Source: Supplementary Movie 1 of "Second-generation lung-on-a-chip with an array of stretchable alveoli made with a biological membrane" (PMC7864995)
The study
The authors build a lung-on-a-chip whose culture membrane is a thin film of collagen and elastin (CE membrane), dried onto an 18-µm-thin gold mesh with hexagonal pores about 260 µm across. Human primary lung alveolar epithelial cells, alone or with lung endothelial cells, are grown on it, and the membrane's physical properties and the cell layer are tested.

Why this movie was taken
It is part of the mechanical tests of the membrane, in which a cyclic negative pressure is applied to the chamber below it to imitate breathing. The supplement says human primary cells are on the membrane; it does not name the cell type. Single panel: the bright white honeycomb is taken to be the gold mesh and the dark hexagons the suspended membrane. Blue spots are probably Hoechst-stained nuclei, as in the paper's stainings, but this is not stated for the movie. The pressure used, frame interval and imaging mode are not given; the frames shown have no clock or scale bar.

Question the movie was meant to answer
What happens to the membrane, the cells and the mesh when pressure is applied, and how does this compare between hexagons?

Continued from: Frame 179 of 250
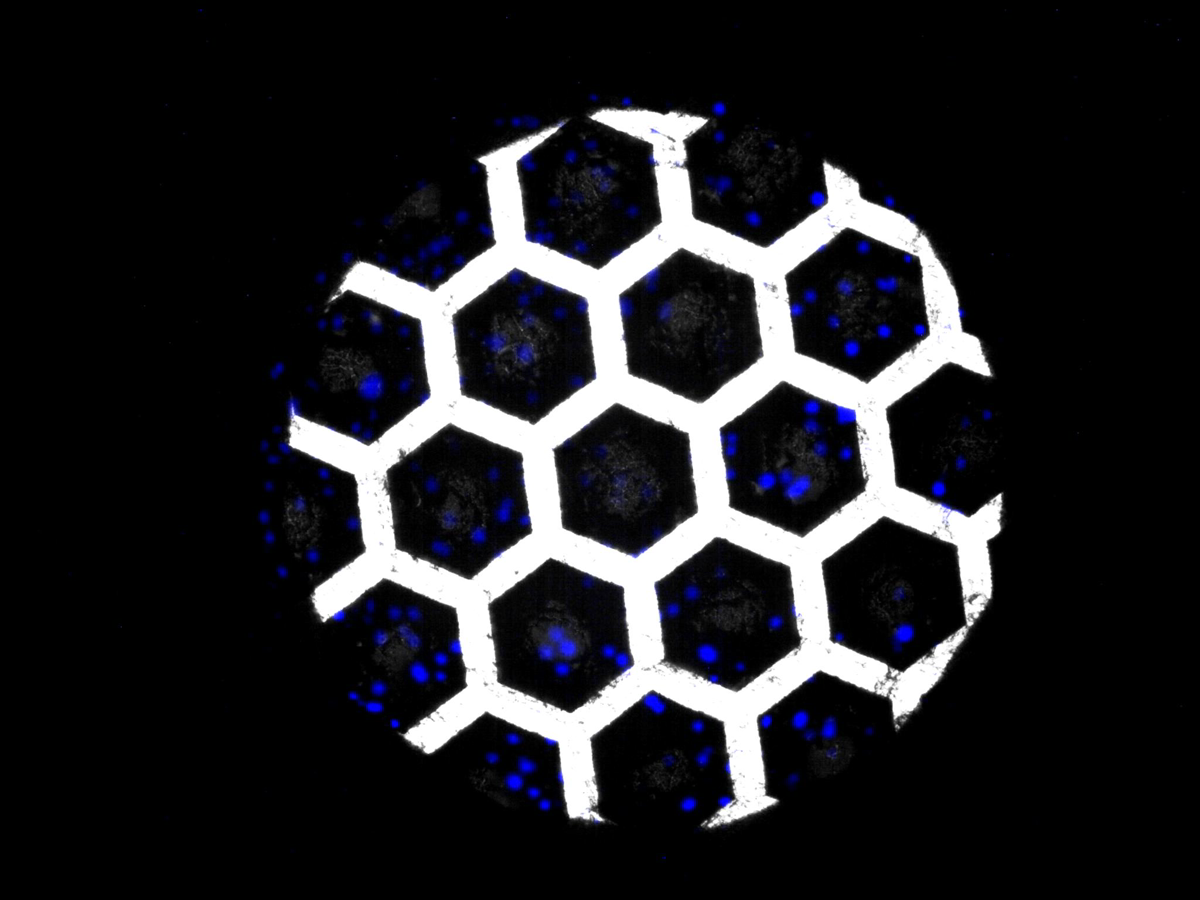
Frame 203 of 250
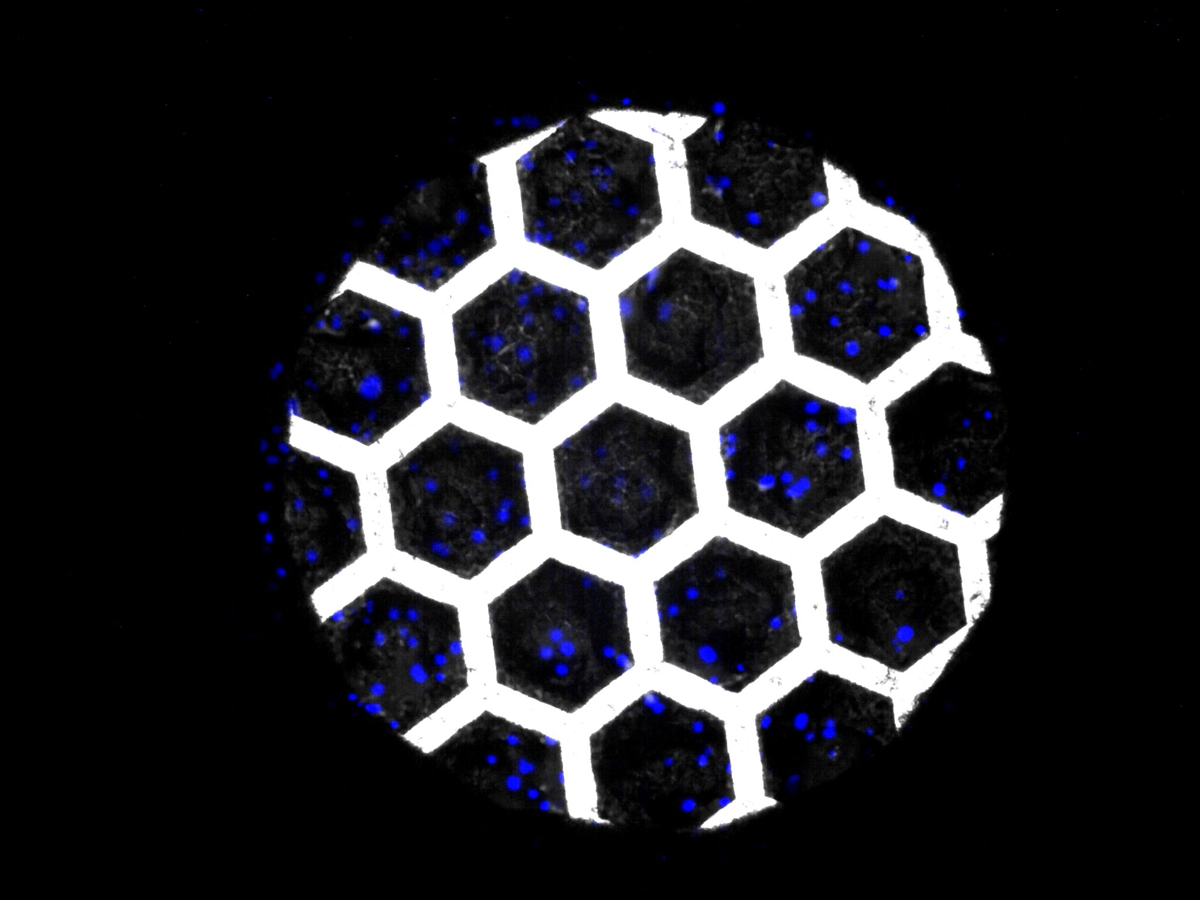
The film nearly completes its third recoil, with its cells still attached. The matrix and cell-surface texture opens into broad webs by frame 183. It has regained about 70 per cent of its brightness beside the bars by frame 191, and nearly all by about frame 197. Nuclei keep sharpening to frame 203, so a slow tail is still running, as in earlier recoils. The lower hexagon's haze again becomes the same four nuclei. The pace of return matches the first two cycles, so the collagen-elastin network shows no obvious fatigue over three strokes, although a small permanent stretch could go unseen.

The sparsely nucleated lower-right hexagon again shows its outer texture late, but this texture is dim there, and relative to its own final level it keeps pace with several other pores. In the upper-central hexagon, a few nuclei stay soft even as the texture sharpens; these cells probably sit above or below the film's focal plane, or are rounded and loosely attached. Curved dark bands there may be slack folds in the unloaded film. Mesh edges clear by frame 183, as in earlier recoils, and no tear appears.

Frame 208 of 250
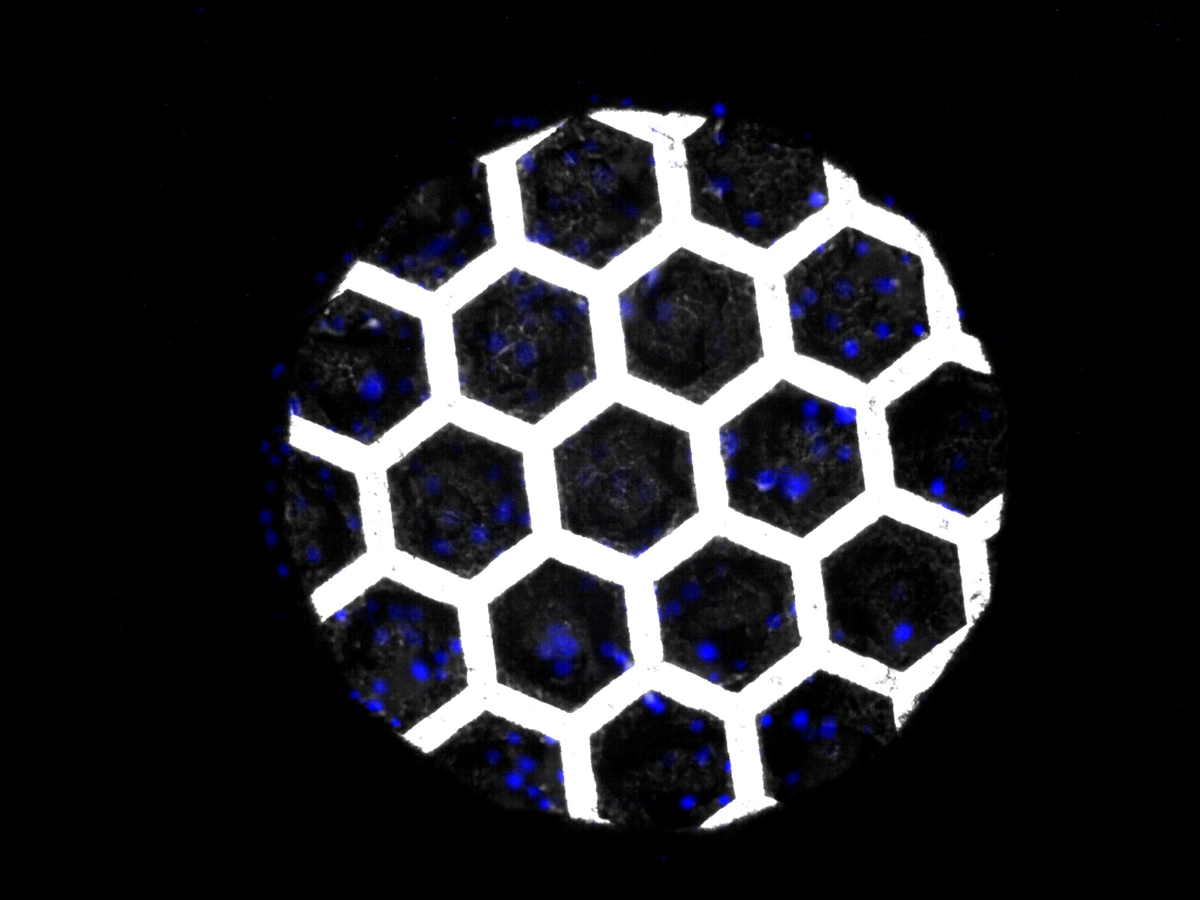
The film begins its fourth load stroke at the end of this interval, bowing out of the focal plane with its cells attached. Until frame 206 it is still flattening very slowly, as nuclei sharpen a little further. At 207 nuclei soften in every pore, and at 208 they blur strongly. Three of the lower hexagon's group of four merge into haze, while nuclei beside the bars mostly stay clearer, again placing the greatest displacement toward mid-span. The upper-right hexagon's more central nuclei blur too, so that pore is loaded as well.

Nuclei began to soften at frames 24, 85, 146 and now 207, each 61 frames after the last, so the pressure cycle is regular and the collagen-elastin network still yields promptly.

Matrix and cell-surface texture remains broad, reaches the bars and even brightens slightly at 208, so nuclei lead again. They led by about two frames in the first stroke, changed together with the texture in the second and led by one in the third. An offset in recording that varies is more likely than a real delay between cells and film. No nuclear rearrangement or tear is evident.

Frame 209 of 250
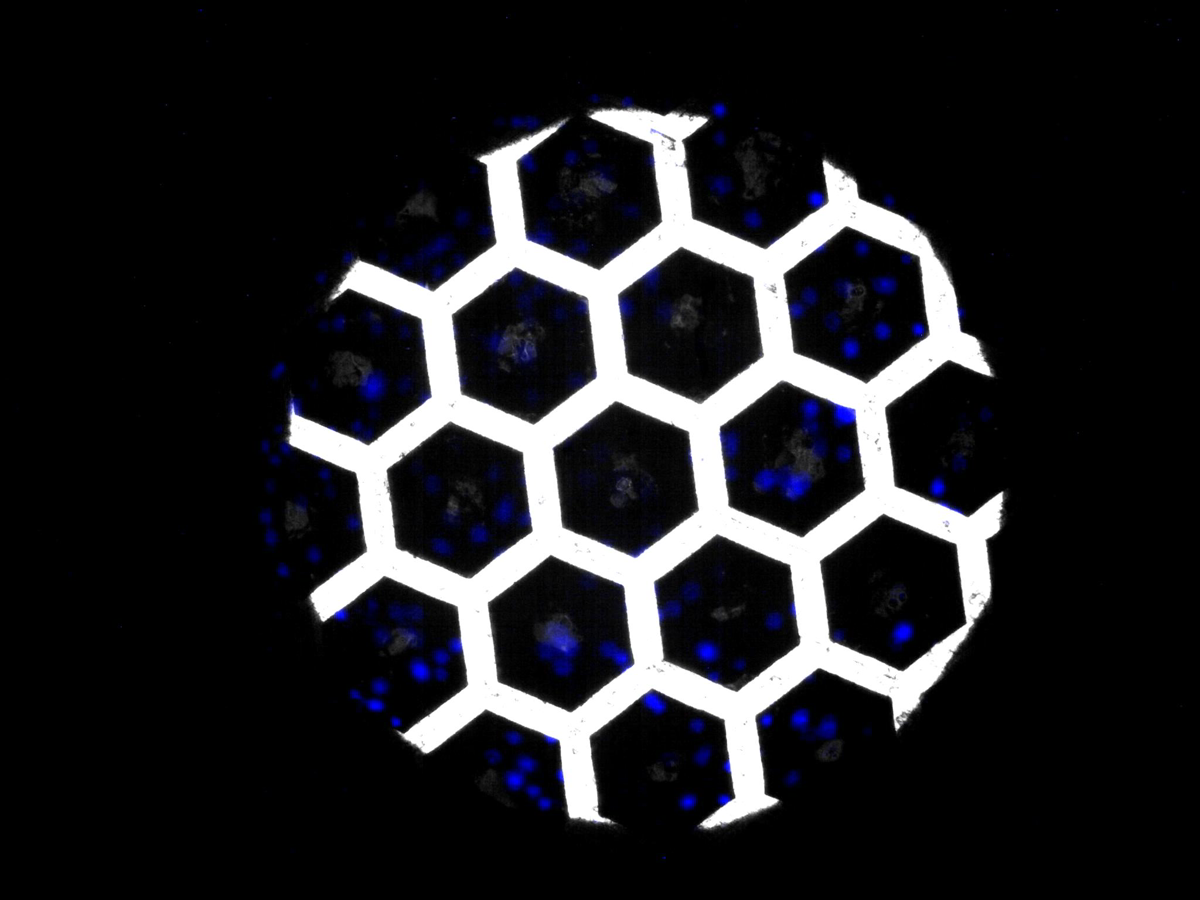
The film completes the fast part of its fourth load stroke, probably doming in every pore and carrying its cells with it. Matrix and cell-surface texture that reached the bars one frame ago now survives only as an irregular patch near mid-span, as expected if only the apex remains level enough to reflect light. Nuclei had already blurred over frames 207 and 208 and now soften only a little more, keeping their neighbours, so the cells show no visible detachment. The two signals thus report the same stroke one or two frames apart, which again favours a small recording offset over two separate movements.

This texture collapse comes 62 frames after the third, matching the previous interval, and is just as abrupt. The collagen-elastin network shows no obvious stiffening, fatigue or tear under repeated load, though strain is unmeasured. Patches differ in size and shape between pores, probably reflecting local curvature, cell cover or film thickness, while the mesh keeps its layout.

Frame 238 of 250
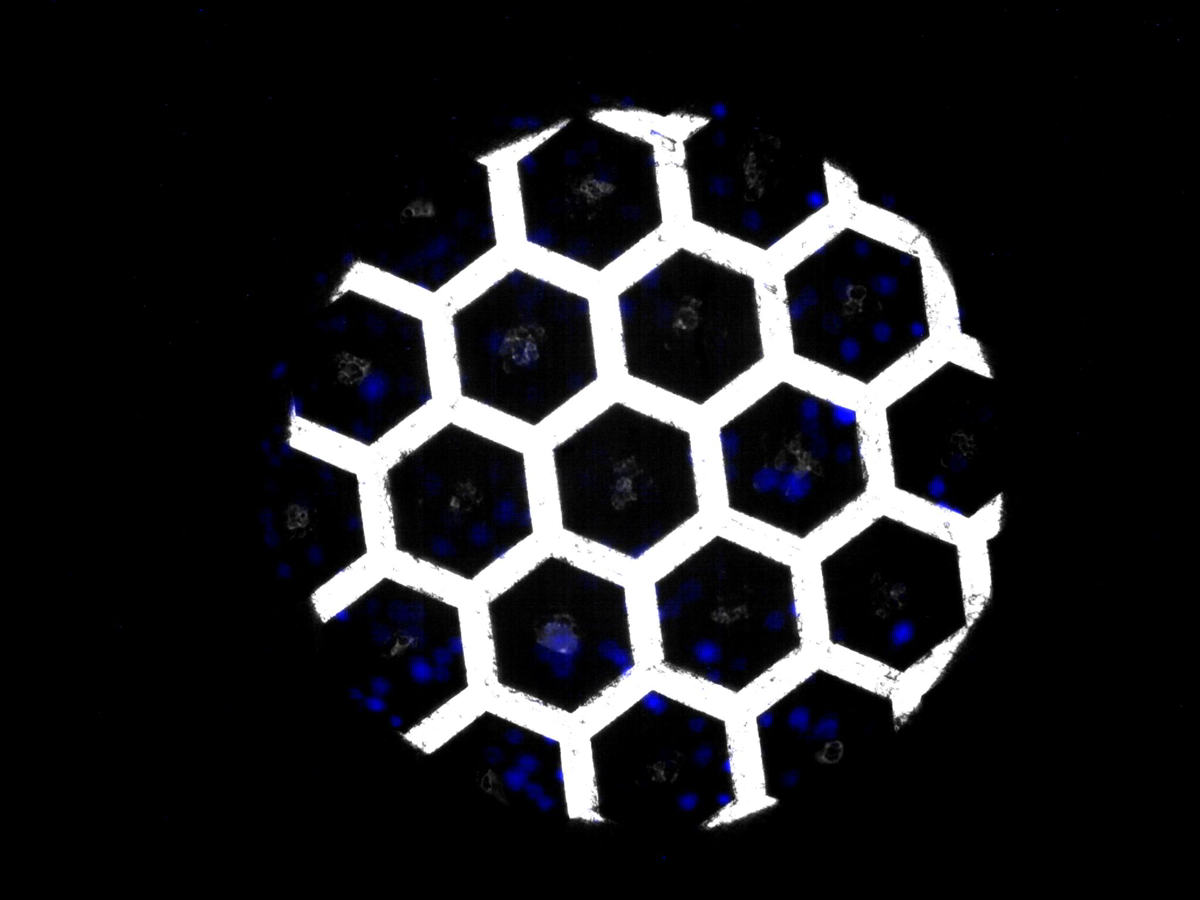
The film completes its fourth load stroke and then settles slowly, probably stretched close to balance with the pressure, with the cells riding on it. By about frame 219 the central patches in most pores have lost their hazy margins, leaving fine rounded outlines, perhaps cell borders. Nuclei on the flanks soften at a falling rate, with about four fifths of the slow change over by frame 222 and little after. The same time course followed each earlier load, so the collagen-elastin network shows no obvious fatigue or growing creep, though strain is unmeasured.

Not every pore narrows: below the hexagon with the brightest nuclear cluster, a compact patch breaks into a slightly wider web. Texture area is therefore an imperfect gauge of doming; local cell relief and focus probably contribute.

Mesh edges again roughen after most of the texture change, continuing until about frame 235, so whatever moves the bars or the focus is slower than the film. The lower hexagon's nuclei remain one haze, so recoil is not yet evident about 30 frames after doming. Nuclei keep their neighbours and no tear appears.

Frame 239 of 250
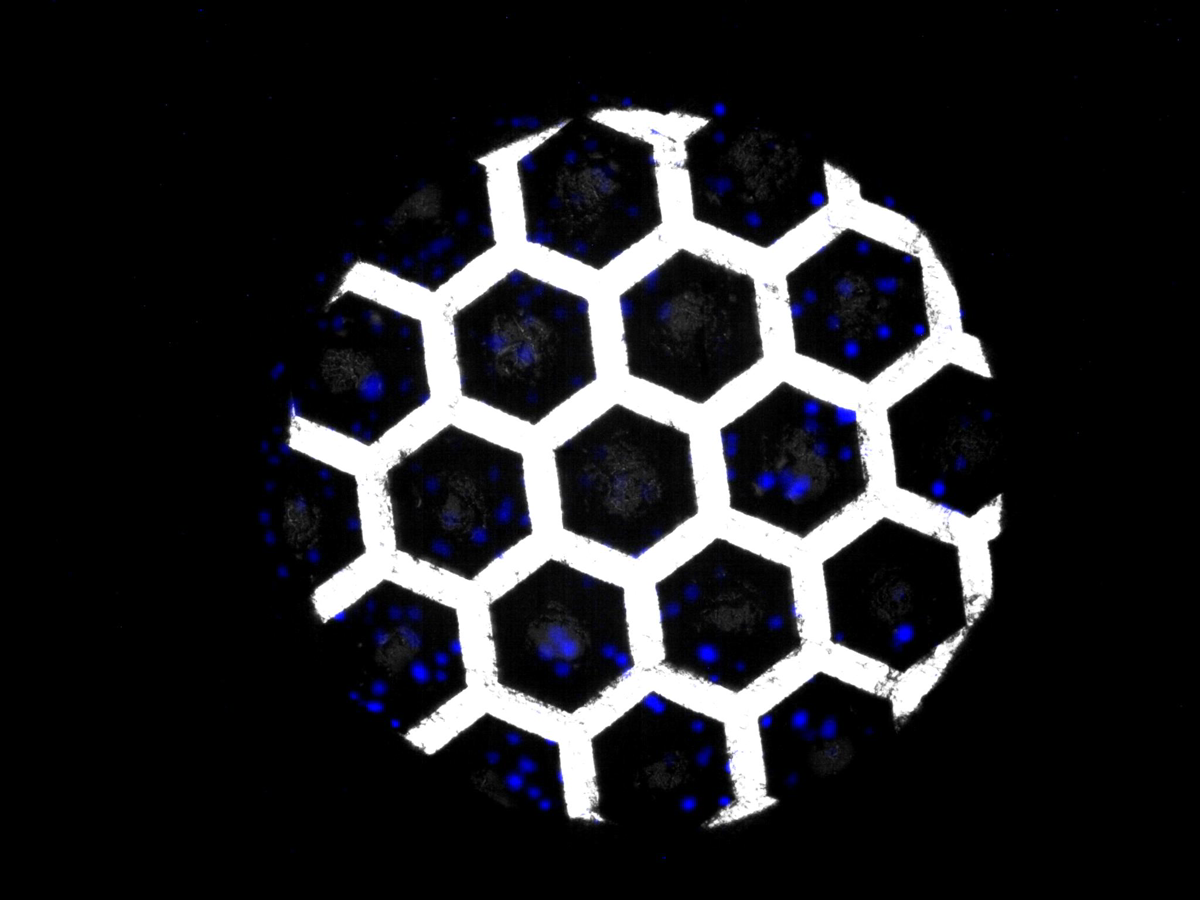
The film recoils for the fourth time, probably as the negative pressure eases, and lifts its cells back toward the mesh plane. The matrix and cell-surface texture opens from fine central outlines into broad, dim patches in nearly every pore, so the domes are flattening, but most patches stop short of the bars and recovery is partial. Nuclei sharpen in place: the lower hexagon's haze separates into overlapping nuclei of its familiar group, while those near the bars are already distinct. These cells therefore stayed attached through the hold.

Nuclei and texture change in the same interval this time, whereas nuclei led by about two frames in the second and third recoils. A varying recording offset explains this better than a real delay between cells and film.

Texture opens 30 frames after doming, close to earlier holds, so the collagen-elastin network still recoils promptly, probably through stored elastic tension. No tear appears. Mesh edges clear only in places, consistent with bars still settling or a shifting focus.

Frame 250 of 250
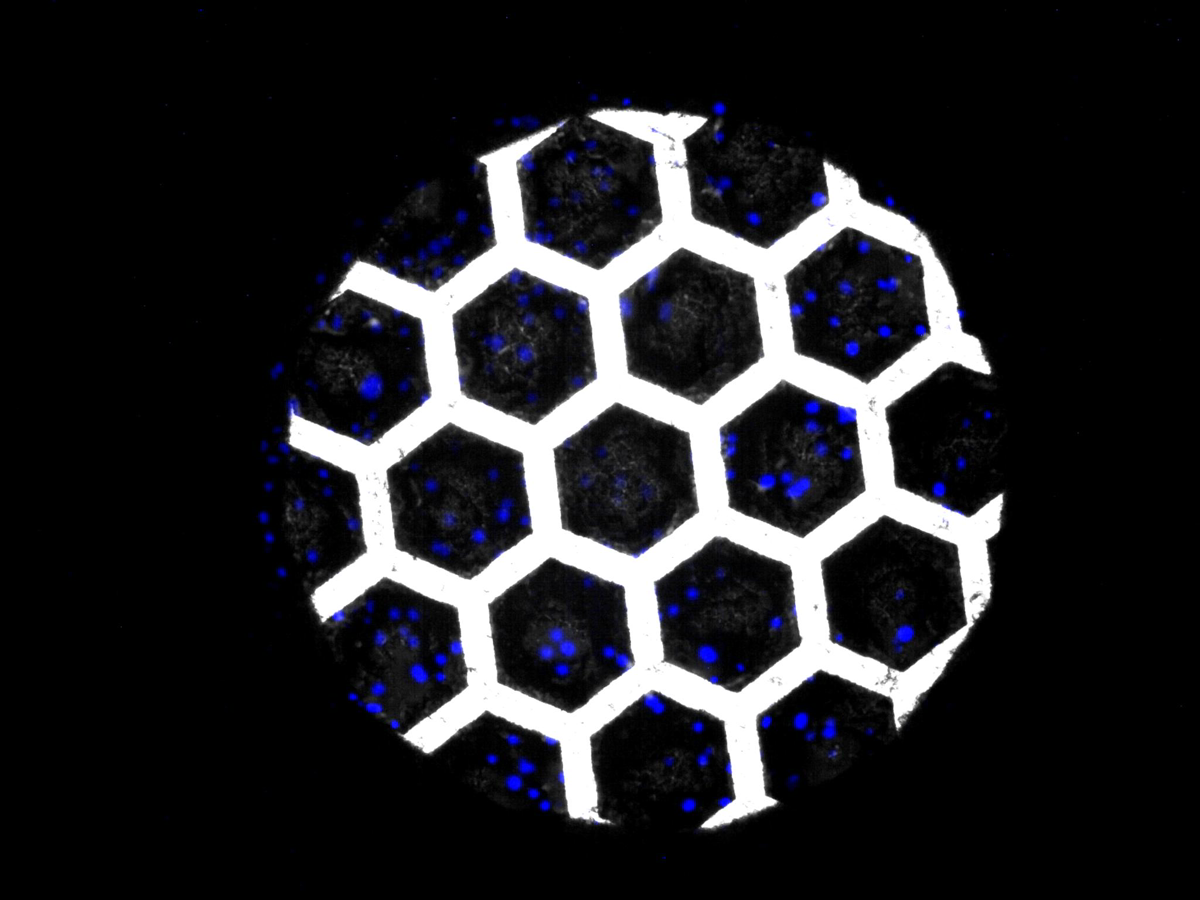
The film recovers for the fourth time and is still flattening when the movie ends, with its cells attached. The return is fastest just after release: by about frame 241 the mesh edges are nearly clean and the central patches have become wider webs. Matrix and cell-surface texture then spreads more gradually, touching the bars in many pores by frame 250, when it has regained a little over half of its brightness there. Texture and nuclei stand about where they stood 11 frames after each earlier release, so the collagen-elastin network still stores and returns elastic energy without obvious fatigue, although the movie stops before this recoil is complete.

The lower hexagon's haze resolves into the same four nuclei, which argues against detachment or rearrangement over four strokes; viability and junctions remain untested. The sparsely nucleated lower-right hexagon is again late to show texture beyond its centre, probably because its texture is dim. The left-hand pore keeps its dark band, which load neither opens nor removes, so it is probably a fixed fold. No tear is visible, but the strain the cells felt remains unmeasured.

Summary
The collagen-elastin film works like a simplified alveolar wall: negative pressure probably bows it within each stiff mesh opening, and matrix tension pulls it back with its attached cells. The movie opens during recovery from an unseen stroke: through frame 23 texture spreads and nuclei sharpen, and frame 1 looks like a film 5 to 9 frames after a release.

Four strokes follow. At frames 26, 85, 147 and 209, matrix and cell-surface texture collapses to a central patch in every pore, as expected for doming. Nuclei start to blur at frames 24, 85, 146 and 207, exactly 61 frames apart, so the cycle is regular and about half of it is loaded. Under load the film goes on yielding, more and more slowly. Texture reopens at frames 56, 117, 179 and 239. Most of the flattening is over by about frames 76, 137 and 197, but nuclei keep sharpening until the next stroke, and the last recoil is only partly complete at frame 250.

Nuclei return to the same arrangement each time. Elastin probably supplies much of the recoil, but its role is not isolated here.

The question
The movie answers this partly. Membrane and cells deflect together in all visible hexagons and recover repeatedly (24–26, 54–56, 85, 115–117, 146–147, 177–179, 207–209, 239), with no obvious tear or cell loss. Recovery follows the same course after each stroke. The same four nuclei reappear in one lower hexagon at frames 138, 203 and 250. The mesh keeps its layout; its edges roughen gradually under load and clear within a few frames of release, which could mean slight bar sag or a focus shift.

Hexagons move in step. Patch size and outline differ between pores and repeat from stroke to stroke, but much of the difference in nuclear blur follows distance from the bars, and the late texture of the lower-right pore mostly reflects its dimness. Clear differences in compliance are therefore not shown. In a related chip, negative pressure deflects the membrane downward (PMC6360510). Direction, depth and strain cannot be measured from above here, cell viability and junctions are not reported, and frame-based times cannot be converted to a breathing rate.

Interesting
First, loading and recovery each combine a fast step with a slower phase. The slow part of loading is half over in about 5 frames, while texture beside the bars takes about 7 to 11 frames to regain half its brightness. I am fairly sure the slow phases are real, since they recur in every cycle, but unsure of cause: viscous loss in matrix and cells, or pressure that itself changes gradually. In a model of the human alveolus, collagen was taken as viscoelastic and elastin as an ideal spring (PMC9294799). Synchronised pressure and deflection records, repeated after elastase or collagenase treatment, could separate the contributions.

Second, nuclei blur most toward mid-span, so cells there move furthest and may receive different strain from those beside the bars. Greater displacement is likely; different strain is a guess. Strong cyclic stretch (30%) drives YAP into the nuclei of rat alveolar type II cells (PMC10591329). Three-dimensional tracking of matrix beads and nuclei, then mapping YAP location and junctions by position, would test whether cells here sense a difference.

Third, nuclei and texture report the same strokes up to about two frames apart, by an amount that varies. Cells cannot move before the film they sit on, so the two signals were probably recorded out of step. Recording both at once, or from the side by optical coherence imaging, would settle when each pore moves and whether pores differ.

